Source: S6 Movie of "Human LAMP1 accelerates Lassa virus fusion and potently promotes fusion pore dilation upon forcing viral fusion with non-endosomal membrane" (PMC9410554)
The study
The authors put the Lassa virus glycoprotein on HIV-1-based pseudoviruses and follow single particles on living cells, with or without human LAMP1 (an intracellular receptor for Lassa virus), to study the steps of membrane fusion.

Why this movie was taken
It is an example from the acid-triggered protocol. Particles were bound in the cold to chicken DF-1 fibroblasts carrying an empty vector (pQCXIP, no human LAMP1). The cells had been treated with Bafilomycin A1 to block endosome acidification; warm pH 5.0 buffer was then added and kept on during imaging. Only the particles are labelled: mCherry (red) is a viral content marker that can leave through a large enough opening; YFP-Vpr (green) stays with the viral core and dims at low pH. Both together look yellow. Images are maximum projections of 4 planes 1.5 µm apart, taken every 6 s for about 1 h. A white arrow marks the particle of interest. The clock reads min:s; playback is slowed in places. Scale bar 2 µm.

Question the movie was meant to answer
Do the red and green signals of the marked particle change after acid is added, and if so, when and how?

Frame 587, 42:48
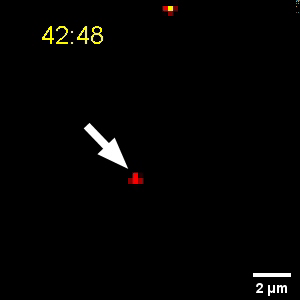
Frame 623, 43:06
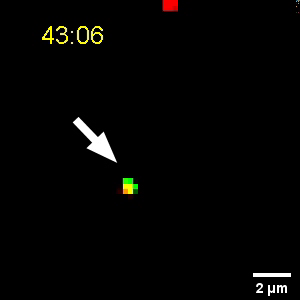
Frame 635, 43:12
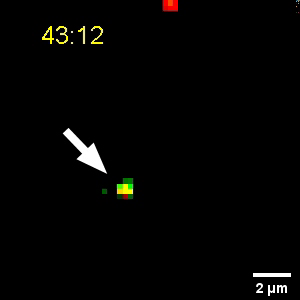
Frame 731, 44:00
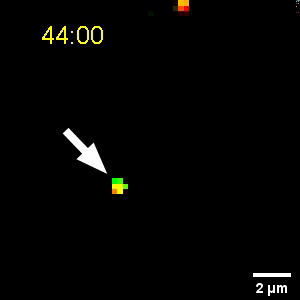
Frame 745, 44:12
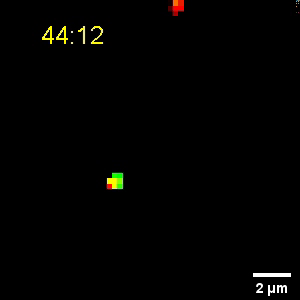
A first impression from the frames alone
A core that was dark for over 20 min re-neutralises within one 6 s interval and stays neutral for 16 min without evident mCherry loss. Seen: YFP-Vpr is undetectable at 42:48, bright by 42:54 and still bright at 58:48, while mCherry is present apart from brief dips. The other virion does not share the change. The small offset between the labels has about the same direction as at 00:00, which favours YFP and mCherry in one particle over a second particle landing on it. Established: YFP is quenched by acid and recovers when neutral. Inference: a small, long-lived fusion pore opened about 43 min after the start without human LAMP1 and did not dilate. A sharp late step after a long dark state suggests a rare, rate-limiting event, such as recruiting one more glycoprotein or passing a hemifusion barrier, rather than slow pH drift. Alternatives are a vesicle losing its acid, or a YFP-rich particle attaching permanently.

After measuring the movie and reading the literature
Stalled viral pore: real, already plotted as Fig 6D
One Lassa-coated virus particle that had been dark (acidic inside) for about 24 minutes regained its pH-sensitive glow within one or two 6-second frames and kept its red content for the remaining 16 minutes, an event that the authors chose, plotted and counted as "fusion without release".

A particle acidified by its surroundings loses its YFP glow; if it fuses with the cell, neutral cytoplasm can restore the glow through a pore too small to pass mCherry. The first reader saw such a return late in S6 Movie and wondered whether it revealed a rare, sharp step without the human receptor.

What could not be tested comes first. These files hold no fusion-dead glycoprotein, no inhibitor movie and no vesicle pH probe, so the cause rests on one particle and on the paper's counts.

The pixels bear out the observation for that particle (1 of 1). YFP averages 3.7 (SD 4.9) from 30 to 42.8 min, is 136 at 42:54 and 187 at 43:00, then holds at 180 (SD 28) to the end, without an mCherry loss step. The colours move together afterwards (correlation 0.97), and no green particle approaches. Against a tidy story, the particle flickered green at up to half of the final level until about 18 min, so the clean dark period is about 24 min. Its identity before 13:40 is unsure, and mCherry dips in single frames, probably through display clipping, since the published trace lacks them.

The event is not unnoticed. The caption gives 42.9 min, Fig 6D plots this particle, and the paper counts this class as nearly half of events without LAMP1, calling it stalled fusion. Among four other movies inspected, one (S3) shows the same outcome; S5 shows the return followed by mCherry loss.

A small pore that does not enlarge is the best reading, though not proven. The acid buffer stayed on and ST-193 reduces such events. But no-release events fell only from about 6% to 2.7% with ST-193 in one experiment, and 15-20% of particles keep mCherry even after detergent. A leaking acid vesicle or an immature particle therefore remains possible. The abrupt rise argues against the leak. The lasting YFP fits incomplete opening, because fully fused cores usually shed YFP-Vpr within minutes, but it cannot tell a stalled pore from an immature particle.

One rate-limiting step is not supported. Without LAMP1 the published curve, read by eye, has a lag of 7-10 min, a half-time near 25 min and is about 88% complete by 43 min. That suggests several steps, and makes this event late but ordinary. The authors already propose several activated trimers.

Verdict: real, correctly seen, and already in the source paper.

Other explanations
1. Fusion of an immature particle with uncleaved mCherry-YFP-Vpr (0.23): for, S6 Fig, authors' text and the unchanged mCherry; against, category fractions change with LAMP1, so not all no-release events are this; untestable here. 2. Unfused particle in a closed vesicle that lost its acid with pumps blocked (0.30): for, micron-scale movement before the event (Fig 6D) suggests uptake, and about 4 in 10 no-release events survive ST-193; against, no slow ramp (at most two frames) and the ST-193 reduction. Authors argue against recycling but the passages read do not test vesicle leak. 3. A second YFP particle landing (below 0.03): against, no incoming green particle, centroid correlation 0.97 over 16 min; co-movement alone would also follow permanent attachment. 4. Focus or display artefact (below 0.02): raw Fig 6D shows the same jump and mCherry has no matching step. 5. Buffer returning to neutral: excluded by the protocol; a red particle at the top edge turns yellow only in single frames.

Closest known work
Nearest: PMC9410554 (opened): same event, same particle, same reading; nothing is left as new in the observation. PMC10406333 (passages opened): same labels and virus, acidification then YFP recovery; slow pore enlargement only mentioned; ST-193 abrogates bulk fusion. PMC3024281 (passages opened): long-lived small pores in an avian retrovirus, from slow content release, not pH recovery. PMC8448326 (passages opened): BMP lipid promotes Lassa pore formation and enlargement in cell-cell fusion. PMC4625717 (passages opened): YFP-Vpr leaves cores after full fusion; a contrast. PMC12697135 (passages opened): small HIV pores collapse with SERINC5, cell-cell fusion. PMC3739801 (not opened, search listing): HIV fusion raises intraviral pH.

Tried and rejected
Checked that the YFP jump was not a splice, repeat or focus change, that mCherry dips are not transient release (they also occur before the event; absent in Fig 6D), and that no second particle landed. mCherry slope before versus after: not significant and confounded by clipping. A YFP:mCherry ratio signature of uncleaved label in published traces: too few traces, dropped. Single-step kinetics against Fig 7A by eye: not supported. The other movies were not measured, only viewed.

